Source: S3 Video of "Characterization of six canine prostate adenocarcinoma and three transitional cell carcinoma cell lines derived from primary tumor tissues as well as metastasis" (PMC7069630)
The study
The authors profile nine cell lines grown from dog prostate and bladder tumours, comparing them with the original tissues and testing their growth, marker proteins and responses to drugs.

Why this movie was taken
It is one of nine movies, one per cell line, made to survey shape and growth behaviour. This line, Adcarc1508, comes from a primary prostate adenocarcinoma of one dog. Cells were seeded at 7,500 per well in a 96-well plate and kept at constant heat, humidity and CO2; no drug treatment is described for these recordings. The view is a single grey transmitted-light panel with no fluorescent marker, at 100x magnification. The same position was imaged every 15 min for about 72 h; the printed clock (days:hours:minutes:seconds) runs from 0 to about 69.5 h. Scale bar 100 µm.

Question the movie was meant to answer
What do cells of this line look like, and how do they grow and arrange themselves on the well bottom over about three days?

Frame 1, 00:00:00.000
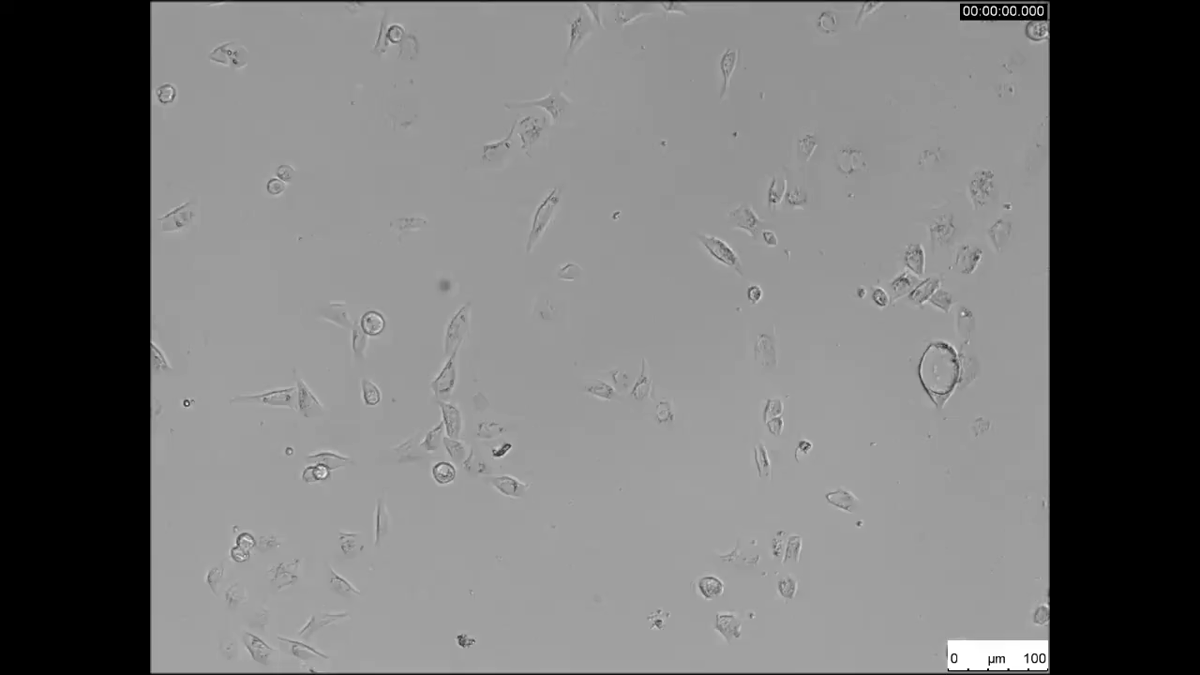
These are cancer cells from a dog's primary prostate adenocarcinoma, grown as a single layer on plastic. Such cells normally settle, grip the surface through integrin adhesions, spread and crawl by actin-driven protrusion, then round up to divide. Carcinoma cells vary in how much epithelial cohesion they keep, so the recording asks whether this line builds tight islands or stays scattered, and how fast it fills the space without drug treatment.

At the start the population is sparse but mostly attached. Many cells have already flattened into spindles, wedges or polygons, some drawing out thin processes, so adhesion and polarization began before the clock did. Most sit alone or in loose chains and small clusters, with no continuous sheet. That could reflect weak cohesion or simply low density.

Scattered bright-rimmed spheres, some paired, are cells with little surface contact: still settling, in mitosis, just divided or detaching, which one frame cannot separate. Small, dark, shrunken bodies are probably dead cells and fragments. One body about 40 by 60 µm has a clear interior, a thick rim and a tapered foot; it is probably a cell distended by a giant vacuole, its cytoplasm pushed to the edge. Later frames can test that.

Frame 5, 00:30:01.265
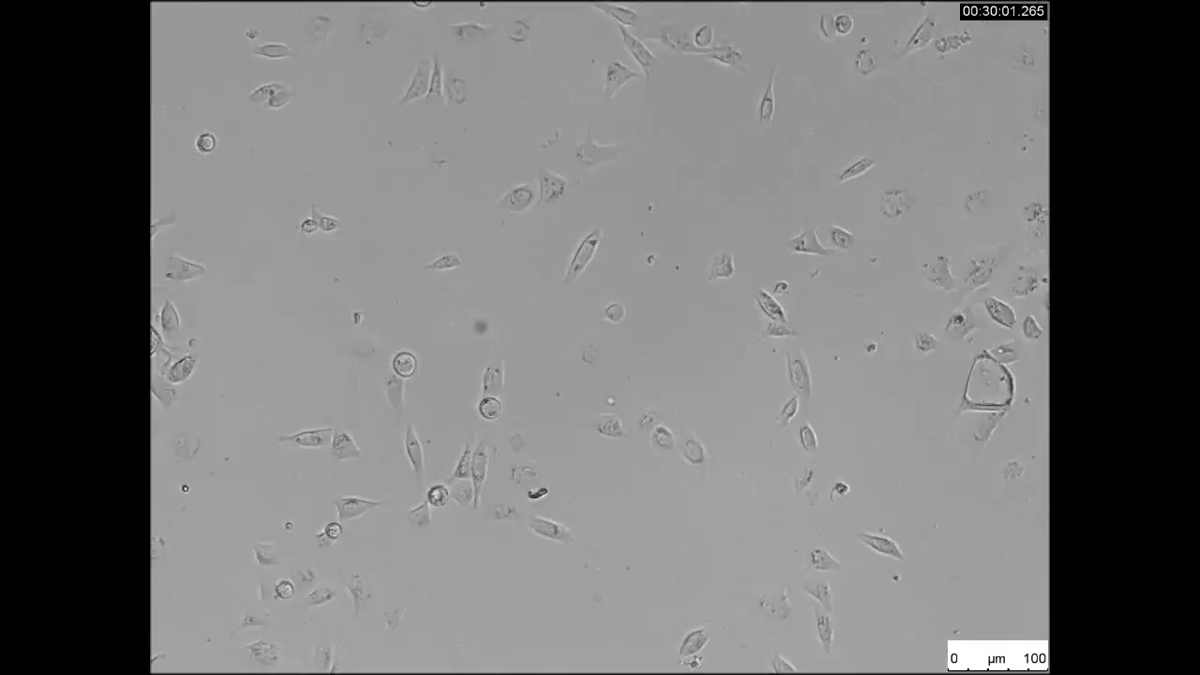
These cells are highly motile and hold each other only loosely: the small chain beside the vacuolated cell opened up within half an hour. At 15 minutes one member stretched a narrow tail back to the group, and by 30 minutes gaps separated most of them. After allowing for a shift of the whole field, several cells moved tens of micrometres, too fast for strong junctions and probably driven by Rac/Arp2/3 protrusion at the front and actomyosin retraction at the rear. That favours weak cohesion over low density alone.

The giant vacuolated cell is alive and adherent. It crept roughly 30 µm, putting out several feet, and its round outline became angular with straight edges, as expected if a contractile cortex pulls between adhesions.

The paired spheres flattened and extended a process, so they were probably new daughters. Elsewhere a spindle in a chain rounded up by 15 minutes and stayed round, probably entering mitosis. Another sphere stayed round throughout.

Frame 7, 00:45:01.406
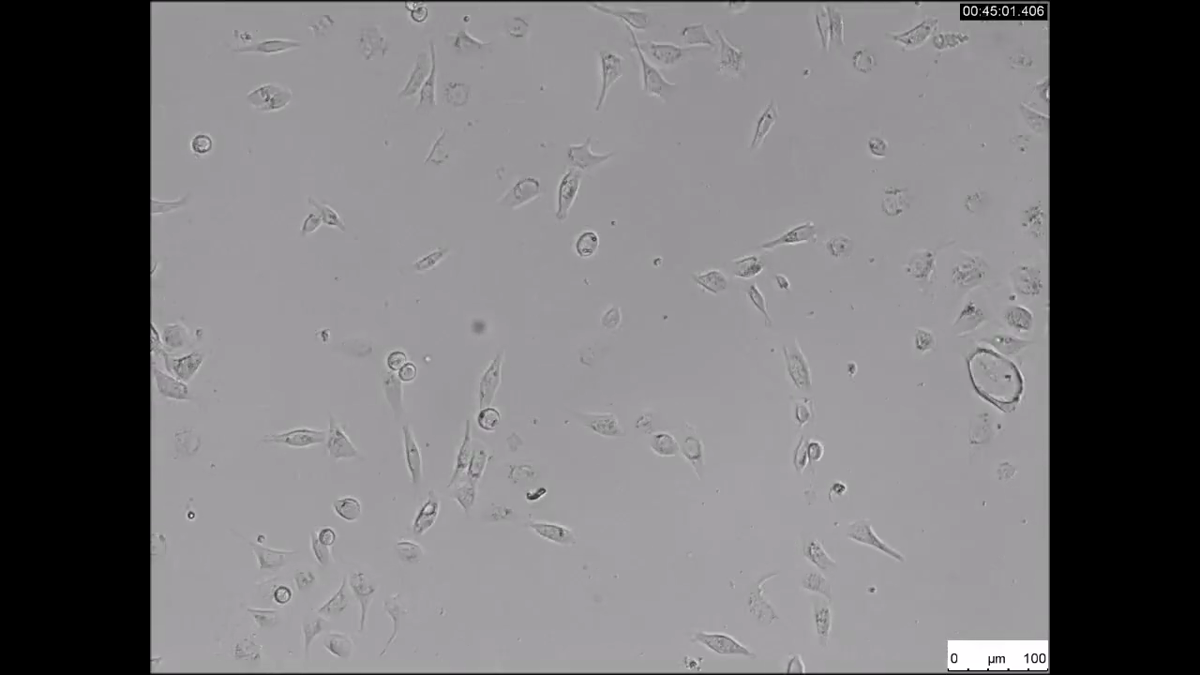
These cells are proliferating. Just above a flattened neighbour, one large sphere has become two smaller touching spheres, so a mitotic cell has completed anaphase and cleaved, or nearly so, within 15 minutes. An actomyosin ring would make that cut, while cortical tension keeps both daughters round.

Other cells are at different steps of the rounding and spreading cycle. The long isolated spindle in mid-field has drawn in its ends and become nearly round, probably entering mitosis, though detachment would look similar. The small pair noted as probable daughters now tapers into two spindles, and a sphere near the top edge has flattened alongside its neighbour, as adhesions re-form. Another sphere, below a spindle, stays round.

The giant vacuolated cell has lost its straight, stretched lower edge and relaxed into a smooth oval, suggesting release of an anchored corner while the vacuole persists. A pale flat cell now lies clear beneath it, so part of what looked like its foot was probably this neighbour.

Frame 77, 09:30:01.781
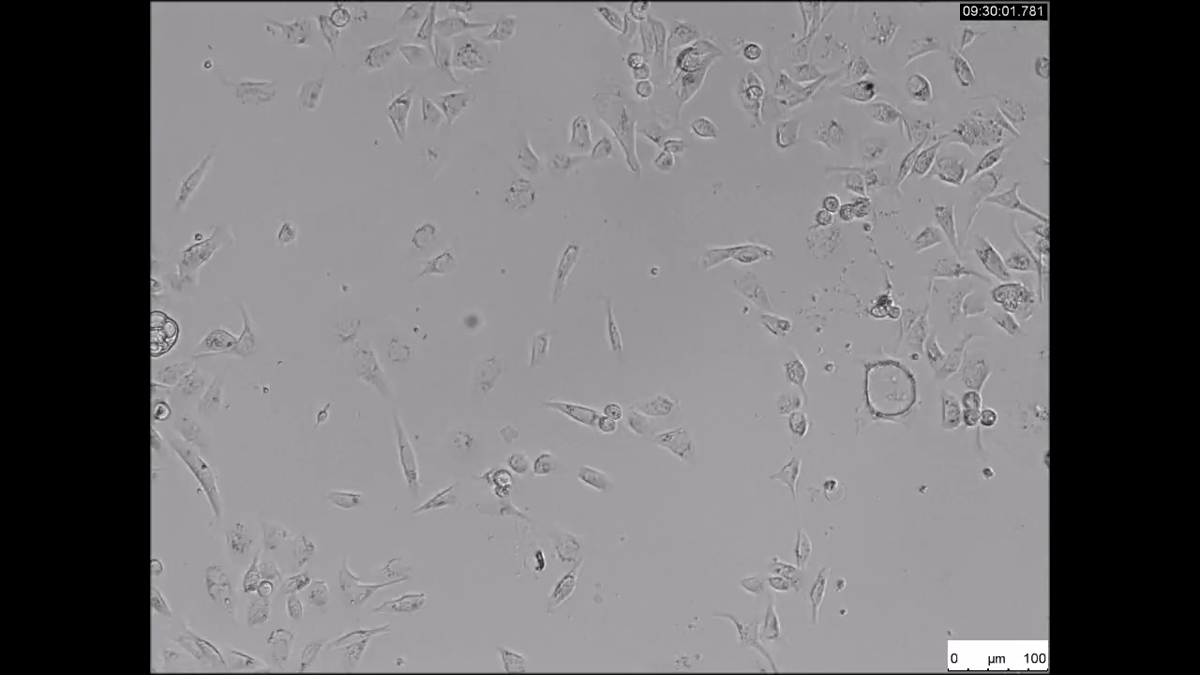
The population is filling the plastic, but unevenly and without forming a sheet. Cells have become much denser toward the upper right, while mid-field stays open. Paired spheres keep appearing, consistent with continuing division, but division alone probably cannot explain so large a local rise in under nine hours, so cells have probably also crawled in. Even where crowded, they remain separate spindles and polygons with gaps between them, strengthening the case for weak junctions.

Some cells die alongside this growth. By about 8 h, one cell above the vacuolated cell was dark, rounded and surrounded by blebs; by 9.5 h a shrunken cluster lay nearby with strings of fragments, probably its remains. This resembles apoptosis, though morphology alone cannot prove it.

The giant vacuolated cell went outward, then crept back more than 100 µm, alternating between angular and rounded outlines, so its vacuole does not prevent traction. A multi-chambered body at the left edge may be another vacuolated cell, or a cluster.

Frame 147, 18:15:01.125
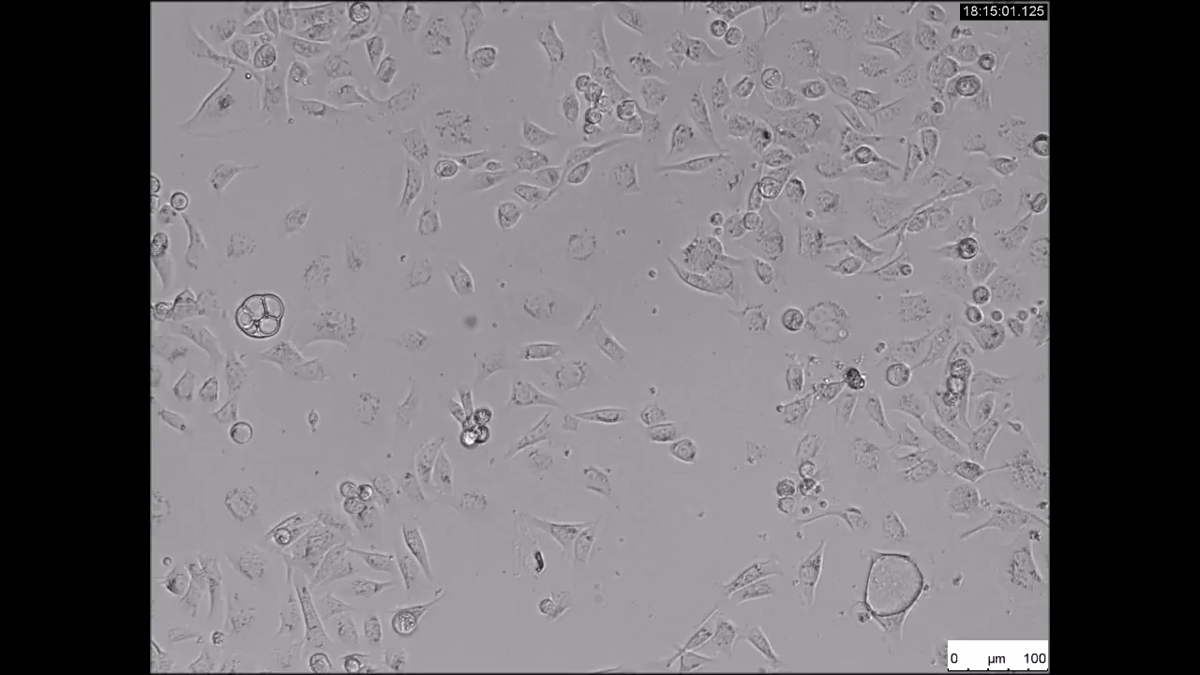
The population keeps expanding while its cells remain individually motile. Cells crowd the upper half and lower left, and flat cells now dot mid-field, yet gaps persist, so the higher density has not produced a sheet. Division probably supplies much of the increase, but not every division holds. Beside a broad flat cell, a sphere about 22 µm across became two touching spheres of about 17 µm between 15:45 and 16:00, yet by 17:15 a single 22 µm sphere sat there again. Regressed cytokinesis, which would leave a binucleate cell, fits well; one daughter engulfing or covering the other would look similar.

The giant vacuolated cell travelled nearly 200 µm down the field, fairly steadily, and now tapers into a foot that may be its own or a neighbour's. Its cytoskeleton evidently still generates traction around the vacuole. The multi-chambered body came inward about 100 µm, mostly before 14 h, then nearly stopped. Its four or five chambers stayed together inside one round outline, favouring a single multivacuolated cell over a loose cluster, but without a visible foot it may have been dragged by neighbours.

The shrunken cluster stayed compact and dark and never respread, supporting death; neighbours probably pushed it along.

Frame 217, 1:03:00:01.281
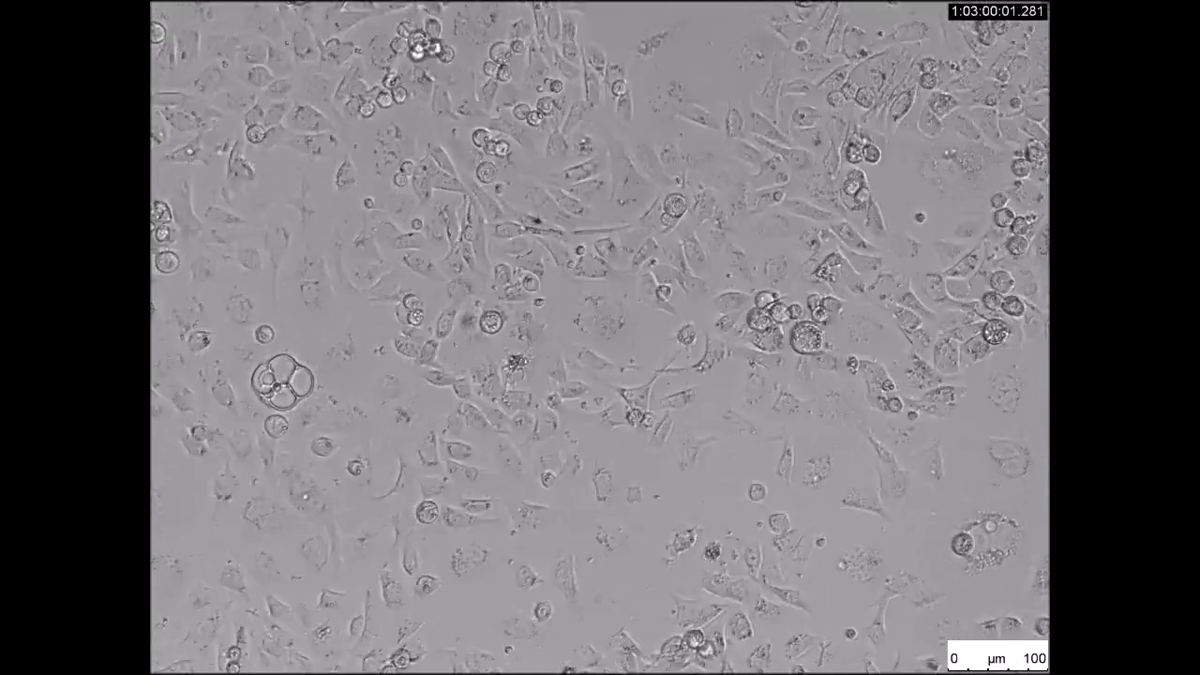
The cells are spreading out of their crowds and occupying the gaps: the central and lower-right spaces have gained spindles and flat cells, while a clearing has opened around one very broad cell at upper right. Migration is therefore redistributing cells while division probably adds to them. More clusters of bright spheres now sit among flat cells, consistent with many divisions but also with weakly attached or dying cells. There is still no sheet.

Size varies strikingly. A broad granular cell at lower right and an oversized sphere in a mid-right cluster may be polyploid or multinucleate, as is common in carcinoma lines, but nuclei are not resolved well enough to tell.

The giant vacuolated cell rounded up, became oval and left the lower edge by about 22:30, so its fate is unknown. The multi-chambered body crept slowly downward and grew from about 50 to 60 µm. Its outline is now lobed, perhaps because its vacuoles are swelling, which weakens my single-cell reading; a tight cluster of vacuolated cells is again plausible.

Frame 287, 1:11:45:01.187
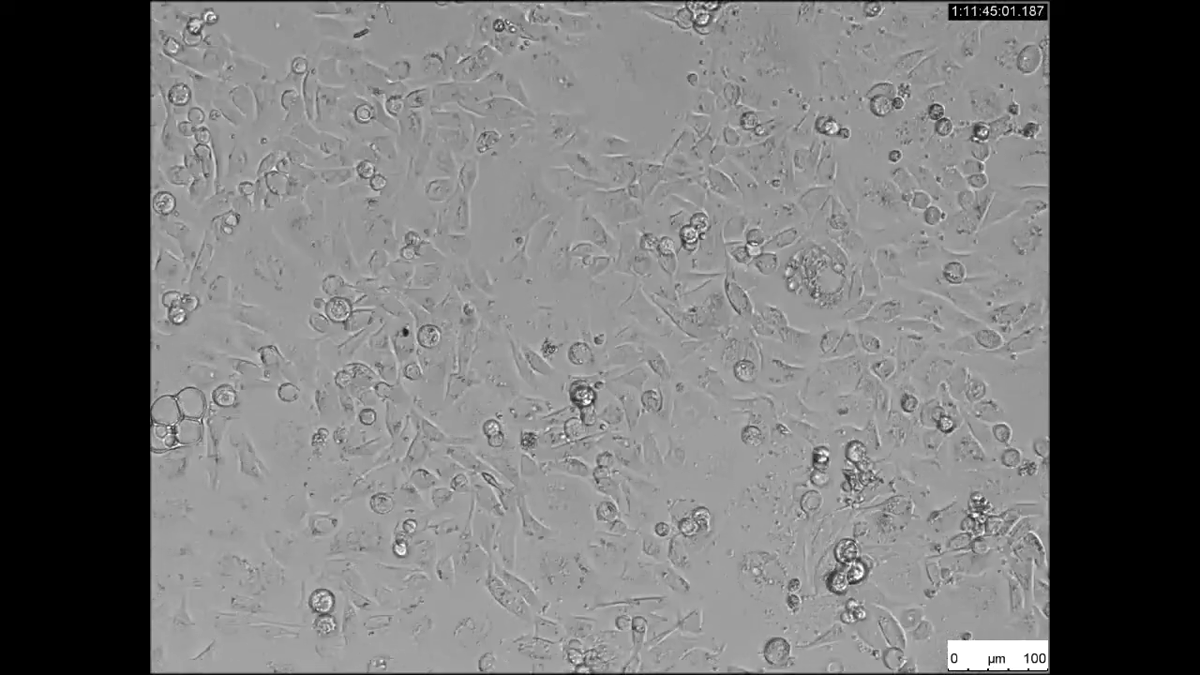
The crowd on the right has streamed down into the lower-right space, where rounded cells packed together by about 32:45 and then partly dispersed among flat neighbours. Turnover now accompanies this movement: by 34:15 shrunken, irregular clumps and scattered particles had appeared there, probably dying cells and their fragments. Nutrient depletion or mitotic failure could contribute, but neither is visible.

Not every sphere is dividing. The oversized one travelled downward, apparently still round for about seven hours until it reached the lower edge, and another stayed against the broad granular cell at lower right for almost as long before that pair left view. Mitosis usually takes about an hour, so arrest, weak attachment or cell-in-cell contact is likelier.

The very broad cell at upper right crept well over 100 µm toward mid-field while narrowing, and its fine granules gave way to coarse vesicles around a clear space. This may be early vacuolation or degeneration. The multi-chambered body reached the left edge, its chambers still joined but bulging separately, so one cell versus a tight cluster remains open.

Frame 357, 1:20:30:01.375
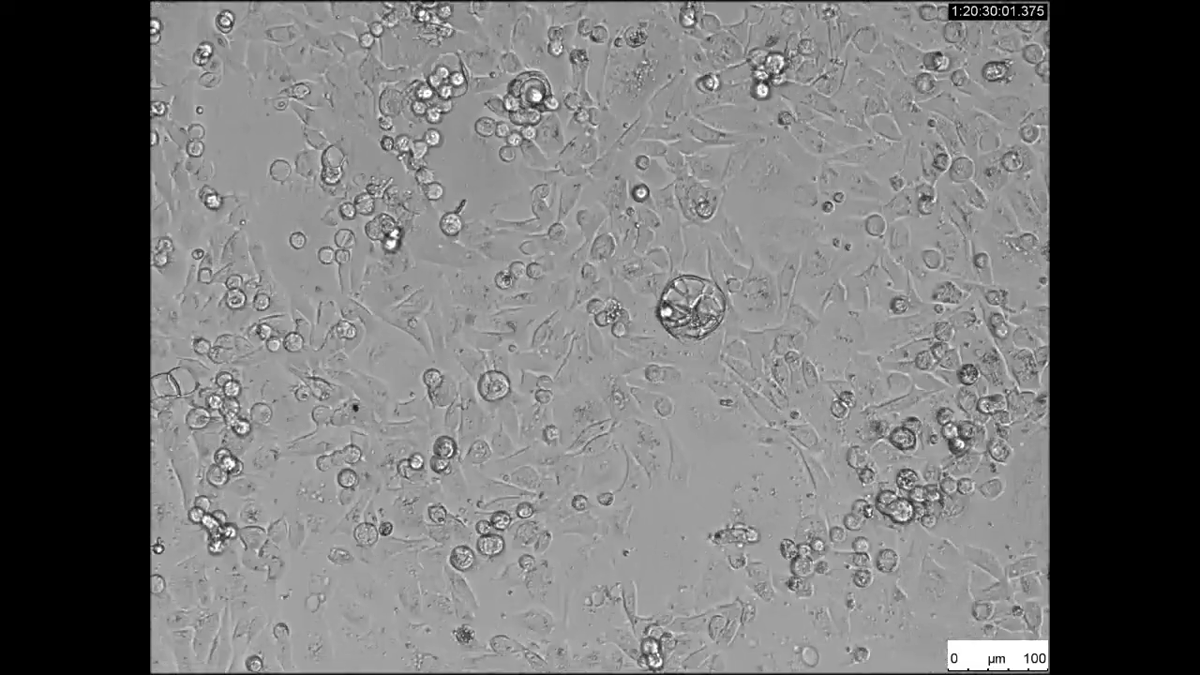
The very broad cell has turned into a multi-chambered vacuolated body. Small clear vacuoles already lined its rim at 35:45–36:30 while its granules packed to one side. They then swelled into block-like side chambers by about 39 h, as the central clear space enlarged into a thin-rimmed vacuole. By 44:30 the cell had rounded into a sphere about 65 µm across, crossed by radiating septa. Vesicle fusion and fluid uptake probably swell it, with cortical tension rounding it as adhesion falls. This argues against simple degeneration and shows that one cell can make such chambers, so the older multi-chambered body may be a single cell too. The rim vacuoles were there before round neighbours pressed against the cell from about 36:30, which favours an internal origin; one neighbour stayed stuck at the rim, so engulfment could still have added to them. A ringed body near the top, with a bright core, may be another vacuolated cell or a cell-in-cell.

Rounded cells have become much commoner, in clumps and chains above flat cells. Some are probably dividing, but large spheres at lower right seem to stay round for hours, suggesting weak attachment or stalled mitosis. Gaps still interrupt the flat layer.

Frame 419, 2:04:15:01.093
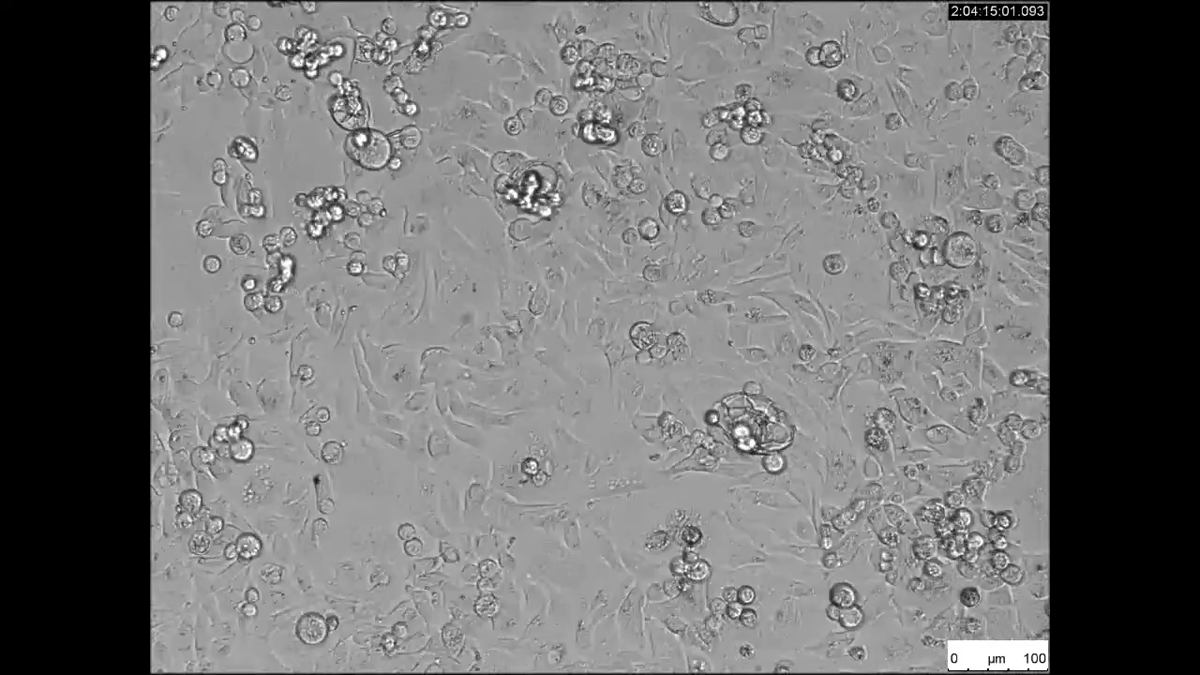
The flat layer has nearly stopped gaining ground while more cells give up surface contact and stick to one another. Cell-covered plastic stayed near four-fifths of the field, but thin spindles now cross much of the former mid-field clearing and bright spheres gather in rosettes above the layer. Enough cell–cell adhesion evidently remains to hold loose clumps, though not to build a continuous sheet.

The multi-chambered vacuolated body stayed intact but repeatedly remodelled. Its round outline gained clear domes by about 47 h, rounded again, loosened at 49:30, then became oval with bright spheres pressed against or inside it. Shifting fluid, vacuole fusion or engulfment could explain this. Another pale body, about 50 µm across, ballooned among rounded cells at upper left between 50:30 and 51:00, apparently from a thin flat cell there, so vacuolation probably recurs in this line.

Near the top, the ringed body became an irregular refractile clump by about 48 h, suggesting degeneration or burial under neighbours. Lower down, a granular sphere became a ragged patch, either respreading or rupturing.

Many bodies shared a slow downward shift. Debris on the plastic kept its place through the first day while cells moved past it, so a common creep of the layer is likelier than stage movement.

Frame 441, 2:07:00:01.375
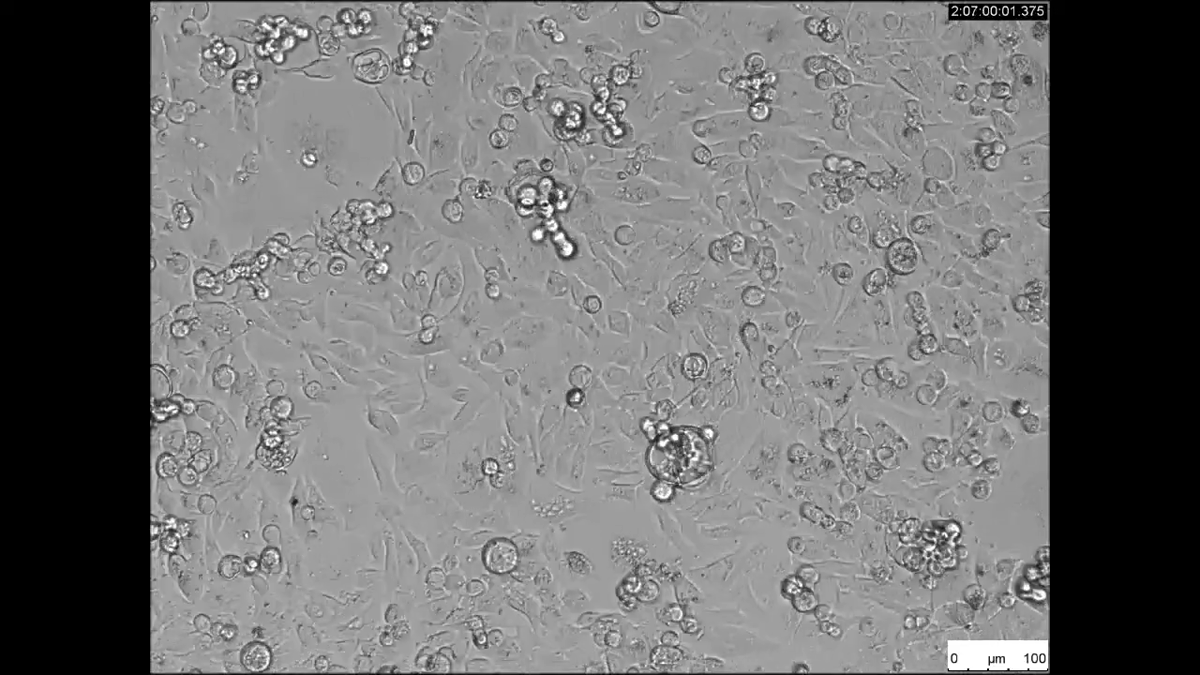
The rounded cells are behaving as dynamic, weakly bonded aggregates above the flat layer. At lower right, one loose clump split by about 54 h: part moved off toward the edge while the rest drew into a compact rosette. Near the top, another clump trailed a string of bright cells by 54:30. Weak junctions under cortical tension could allow both compaction and shedding, while flat cells tow or release the clumps.

The multi-chambered vacuolated body rounded from an oval into a sphere, keeping several small cells stuck to its rim. Its bright contents shifted and darkened, so its interior is still rearranging, though engulfment remains unproven.

The ballooned body at upper left burst. It was still a taut sphere at 53:30, but by 53:45 only a fading ring, spilled fine granules and a small bright sphere remained on open plastic. In other cancer cells extreme vacuolation can end in loss of membrane integrity, called methuosis (PMC4329815); whether that applies here is unknown. A separate chambered cell pressed against it survived, tapered by about 54 h, moved roughly 70 µm away and rounded by 55 h.

At lower left of centre, a large tapered cell became a broad sphere between about 54:00 and 54:30. Mitotic entry, possibly of a polyploid cell, or detachment would fit; no division has followed yet.

